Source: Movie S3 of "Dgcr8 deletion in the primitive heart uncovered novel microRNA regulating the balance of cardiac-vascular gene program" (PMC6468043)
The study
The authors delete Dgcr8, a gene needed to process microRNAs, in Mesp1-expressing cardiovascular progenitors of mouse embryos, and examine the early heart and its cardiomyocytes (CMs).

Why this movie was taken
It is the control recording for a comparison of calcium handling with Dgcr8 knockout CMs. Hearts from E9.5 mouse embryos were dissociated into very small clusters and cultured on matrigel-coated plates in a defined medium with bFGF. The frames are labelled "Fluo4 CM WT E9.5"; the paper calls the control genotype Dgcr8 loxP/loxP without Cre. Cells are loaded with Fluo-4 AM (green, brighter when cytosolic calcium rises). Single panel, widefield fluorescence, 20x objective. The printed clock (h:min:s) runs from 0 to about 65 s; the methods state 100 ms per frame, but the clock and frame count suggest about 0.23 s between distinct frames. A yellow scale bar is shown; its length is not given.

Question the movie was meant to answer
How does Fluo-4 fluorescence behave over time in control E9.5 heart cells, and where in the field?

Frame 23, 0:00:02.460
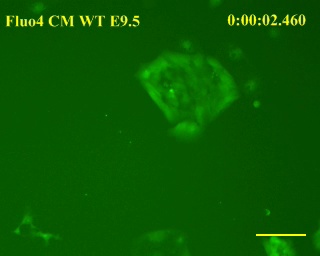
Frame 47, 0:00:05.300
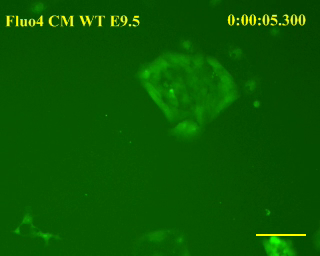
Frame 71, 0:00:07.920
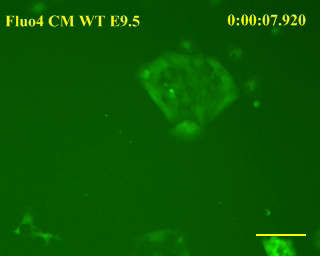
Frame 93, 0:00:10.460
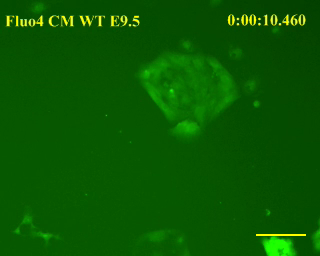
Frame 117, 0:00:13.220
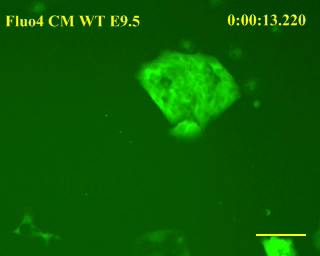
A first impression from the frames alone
The rounded lobe leads the upstroke in a fixed order over the whole minute. Whenever an upstroke is caught early (10.46, 28.19, 40.81, 54.02, 62.43 s), the lobe has made the most of its rise, then the interior, then the far border. All regions are at rest about 0.1 s earlier, so the lead is tens of milliseconds. The fixed order suggests a stable pacemaker site in or near a morphologically distinct piece, perhaps inflow-like tissue. This is inference: faster calcium-release kinetics or upstream excitation out of focus could give the same order.

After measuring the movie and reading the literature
Small lobe brightens fastest on nearly every beat
In one beating clump of normal embryonic mouse heart cells, a small rounded lobe was ahead of the rest in all 23 beats whose calcium rise was caught part-way, but a sharper rise in the lobe explains this at least as well as an earlier start, so a pacemaker is not shown.

What counts against the pacemaker idea comes first. I compared two accounts of the lobe's lead: it starts earlier, or it starts with its neighbours and rises more sharply. The second fitted better at each exposure time tried, and adding a delay did not improve it. A faint lobe brightening just before each beat, visible in the average map, was not significant in a paired test: 14 of 22 beats, p=0.085. Within the body, onset does not change with distance from the lobe. The decisive tests, fast voltage imaging, removing the lobe and staining for pacemaker markers, cannot be run on this movie.

What is seen is firm but narrow. One clump of control E9.5 mouse heart cells made 25 beats in about 65 s. Frames are about 0.1 s apart, and each upstroke gives one part-risen frame. In 23 of 23 beats with the body below about 80% of its rise, the lobe was ahead of the interior and the interior ahead of every border. The most advanced pixel lay in the lobe in 22 of 25 beats. In both late catches the lobe was no longer ahead. So the first reader's order is real, although the stated lead in time is not established.

The order has more than one cause. Interior before border is mainly kinetics: regions that rise early also decay fast (r=-0.76), and the interior has almost no offset. The lobe stands apart, with an abrupt step at the cleft. A sharper early rise is my best explanation (50%); a fixed early-activation site in or beside it remains possible (33%), with a lead that the combined model puts at 6-11 ms. Out-of-focus excitation (10%) and movement (6%) also remain. A wide box that tolerates movement keeps the lobe ahead in 23 of 23, but cuts the mean lead from 0.21 to 0.07. Saturation and shared flicker are excluded, and rolling shutter is very unlikely.

The paper reduces this recording to one rhythmic trace and decay time (Fig. 1I-J), and its supplements show no spatial calcium analysis. No other movie offers a replicate. Nearest is the Fluo-4 mapping of neonatal rat cultures, where beats start from restricted sites; regional differences in calcium rise time are known in zebrafish hearts. What is left is one new example of a stable regional order, with cause untested.

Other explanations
1. Fixed early-activation (pacemaker) site in or beside the lobe: about 33%. For: order constant in 23/23; most advanced pixel in the lobe in 22/25; abrupt step at the cleft; a combined model allows 6-11 ms of lead. Against: delay alone fits worse and is not needed; no onset gradient with distance in the body (0.007, 0.010, 0.010, 0.005, 0.014, 0.000); pre-upstroke rise not significant (14/22, p=0.085). Inflow-like identity: no evidence here.
2. Excitation entering from out-of-focus tissue beside or beneath the lobe: about 10%. For: lobe rounded and blurred. Against: none visible; not excluded.
3. Contraction or focus shift of the lobe adding to its early brightness: about 6%. For: lobe registration shifts about 0.5 px against 0.05 px for debris; the lead shrinks from 0.210 to 0.072 in the wide box. Against: wide box still ahead in 23/23.
4. Rolling shutter or codec effects: about 1%. Against: row gradient 0.0005 per row and an abrupt cleft step.
Shared illumination flicker is excluded because the second cluster keeps its own rhythm.

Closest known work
Nearest: PMC4452796 (opened): Fluo-4 mapping of neonatal rat monolayers; beats start from restricted sites, 1.3 per culture on glass. Same: dye and spatially fixed early region. Differs: true activation maps, neonatal rat, larger field. Left as new here: only a fixed normalised-rise order in one E9.5 mouse clump, with onset unresolved.
PMC5747520 (opened): zebrafish heart; fewer than 10 inflow cells start each beat at 52 hpf and calcium rise times differ by region. Same: regional rise times, the effect favoured here. Differs: whole heart, species.
PMC5059139 (opened): mouse crescent calcium propagation, earlier stage, intact embryo.
PMC4679406 (opened): review; venous pole has pro-pacemaking Hcn4/Shox2 cells and a SAN structure by E9.5; makes inflow identity possible, not shown.
Search titles and openings showed no activation map of dissociated E9.5 mouse heart clusters; an incomplete search.

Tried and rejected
My first draft read the regression offset as an onset lead of 15-30 ms (60%). The model test run afterwards came out against it, so I withdrew that claim and that time. The pre-upstroke lobe rise was dropped as evidence: paired p=0.085, 14/22, and single-beat values overlap noise. Also rejected: global flicker and saturation, rolling shutter, motion as sole cause. A wave across the body: lead falls with distance (r=-0.42), but decay kinetics relate more strongly (r=-0.76), and onset is flat. Other movies: too sparse or noisy for a repeat. Caveat: a check assumed a shared 100 ms frame step and two-exponential rises.

